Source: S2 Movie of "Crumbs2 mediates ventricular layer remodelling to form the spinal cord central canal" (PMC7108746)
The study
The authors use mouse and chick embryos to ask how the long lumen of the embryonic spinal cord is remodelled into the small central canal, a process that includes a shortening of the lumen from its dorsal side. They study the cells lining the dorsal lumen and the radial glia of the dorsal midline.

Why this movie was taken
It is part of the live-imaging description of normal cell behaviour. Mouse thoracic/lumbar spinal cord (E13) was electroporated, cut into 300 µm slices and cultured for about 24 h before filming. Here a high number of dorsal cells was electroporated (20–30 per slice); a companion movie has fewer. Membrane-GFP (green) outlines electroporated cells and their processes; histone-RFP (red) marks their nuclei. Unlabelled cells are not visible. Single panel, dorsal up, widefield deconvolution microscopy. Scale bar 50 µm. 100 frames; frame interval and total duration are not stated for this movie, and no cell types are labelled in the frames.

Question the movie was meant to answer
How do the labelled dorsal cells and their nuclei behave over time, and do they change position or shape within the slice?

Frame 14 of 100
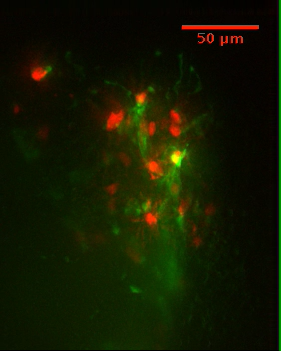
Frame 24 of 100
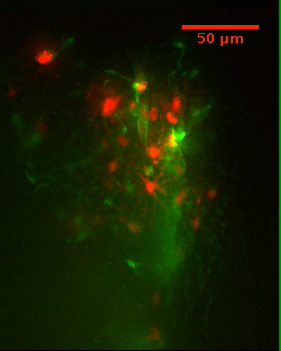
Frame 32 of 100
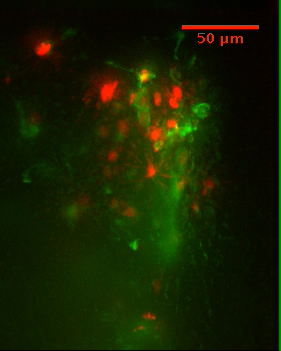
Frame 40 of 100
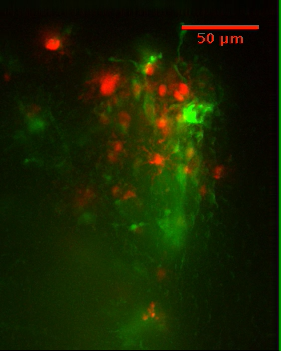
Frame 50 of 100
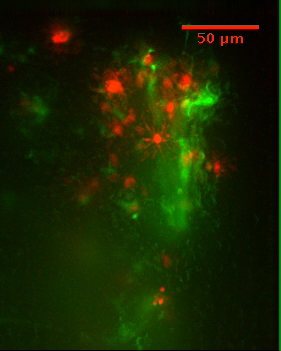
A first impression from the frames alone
Several RFP-bearing bodies change from smooth, nucleus-like shapes to branched cells with RFP throughout their branches. Frames: smooth ovoid RFP bodies later show radial branches, first the stellate cell (about 13-20), then the flanking and dorsal cells (about 46-60). The branches carry RFP with little matching membrane-GFP. Established: histone-RFP should stay nuclear, and embryonic microglia do not arise from the electroporated neuroepithelium. Inference: phagocytes may have taken up label. However, even filling of fine branches is hard to explain by engulfed chromatin confined to phagosomes, so leaked histone-RFP, escape of label into the cytosol, or electroporated cells changing state should stay open. If phagocytes explain it, some RFP bodies counted as dorsal nuclei are not electroporated cells at all.

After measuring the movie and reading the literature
A "migrating nucleus" is really a branched cell
In a spinal cord slice where red should mark only the nuclei of labelled cells, a few red bodies are star-shaped cells filled with red and lacking green outlines, including the one the paper marks as a nucleus migrating dorsally; they may be scavenger cells that picked up the red label, but no identity test exists.

No marker, depletion or cytosolic-reporter test exists for these films, so cell identity is untested. What can be seen is narrower than the finding claims.

Histone-RFP should reveal compact nuclei, and most red bodies here are compact. Clearly branched ones number 1 of 19 at frame 20, 2 of 24 at frame 50 and 5 of 31 at frame 88, by eye. The best case is a short, faintly spoked spindle at frames 6-11; it rounds up at 13-14 and by 17-22 carries about a dozen radial red processes, remodelled to the end. Its spoke amplitude triples by frames 19-24. That index is not specific, since crowded or elongated compact bodies also score high; the images carry the claim. Other objects keep their sharpness, so this is not a global refocus. Its spokes carry no matching GFP: green added artificially at 10% of the red would raise the correlation from 0.13 to 0.51.

The 'nucleus becomes branched cell' part is weaker. The dorsal body's halo resolves at frames 51-54 into at least two objects, the flank cell's spokes are weak and fade, and no clean transfer of red from body to branches was measured. In S1, the only other movie with histone-RFP, GFP-free branched red bodies recur, but the large star sharpens from a blur, suggesting focus. S3 and S4 have no RFP.

The consequence is specific. S3A Fig follows this one body and calls it a nucleus that migrates dorsally, and the text uses the movie to suggest active migration of delaminated cells. The branches are visible there and undiscussed. About half to 70% of its travel is shared by the field: 174 px against 108-124 px of registered drift, or 161 against 83 px by neighbours. A net 33-51 um remains, so it does move. The paper's main delamination evidence, from S1 and chick, is untouched.

Microglia or macrophages that took up label are the best explanation, at about 60%. Form, remodelling, absent GFP and nearby green debris fit, and plasmid and electroporation attract and activate embryonic microglia. Against it, no engulfment delivering RFP was identified, few cells die in this tissue in vivo, and the branches look evenly filled. Because GFP and RFP were separate plasmids, a red-only electroporated cell with leaked histone-RFP stays open at about 18%.

The nearest paper opened, PMC6325556, warns about microglia in electroporated cortex; what is new is this one mislabelled example. IBA1 and SOX2 staining of filmed slices would decide it.

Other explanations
(a) Electroporated neural or glial cells with leaked or excess histone-RFP, or changing state, about 18%. For: GFP-GPI and RFP-H2B are listed as separate plasmids, so missing GFP does not exclude electroporation; continuous filling. Against: remodelling radial processes are unlike the bipolar GFP cells in S1 and S3; most RFP bodies of similar brightness stay compact.
(b) Phagocytes directly transfected, or autofluorescent, about 10%. For: plasmid reaches microglia. Against: histone-RFP should stay nuclear; autofluorescence would be expected in green too, and the stellate spokes have none.
(c) Focus, overlap or deconvolution as the whole explanation, about 7%. For: the S1 star sharpens from a blur over frames 100-327, and the dorsal body resolves into two objects. Against: individual evolving branches and flat sharpness elsewhere. It probably explains much of the apparent conversion in time, though not the branches.
(d) Dying cell releasing histone-RFP, about 5%. Against: the stellate cell remodels and moves for over 80 frames.

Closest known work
Nearest, opened: PMC6325556. Plasmid DNA makes microglia accumulate apically in E14 cortex, with slice movies and a caution on interpreting microglia in electroporated tissue. Same: electroporated embryonic CNS slices. Differs: microglia carry Cx3cr1-GFP; no histone-RFP in microglia in the passages read. Left as new: a branched, RFP-filled, GFP-free body in spinal cord slices used in a published figure as a migrating nucleus.
PMC5998590 (opened): electroporation activates microglia and raises hypothalamic, not cortical, cell death; fixed brain.
PMC10820749 (opened): zebrafish retina, glial reporters found inside microglia with apoptotic cargo; same kind of label transfer.
PMC6956438 (opened): same mouse tissue, few apoptotic cells; no microglia passage returned.
PMC7612538 (opened): fly efferocytosis reporter, general background.
PMC4553390 (abstract only): zebrafish spinal microglia engulfing neurons.

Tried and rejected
Global refocus at frame 13 and spliced frames: not supported. Body-to-branch redistribution of RFP: not shown, body and annulus do not trade signal cleanly. Spoke index as an automatic detector: rejected, because compact or crowded bodies score 14-19, and the normalised form shows no trend in branched bodies; counts were therefore made by eye. Nearest-peak tracks merged for some neighbours, so drift was re-estimated with back-checked tracks and registration. GFP absence without a positive control was insufficient; the injection control was added. Searches for label-filled microglia mistaken for progenitors found no direct precedent.

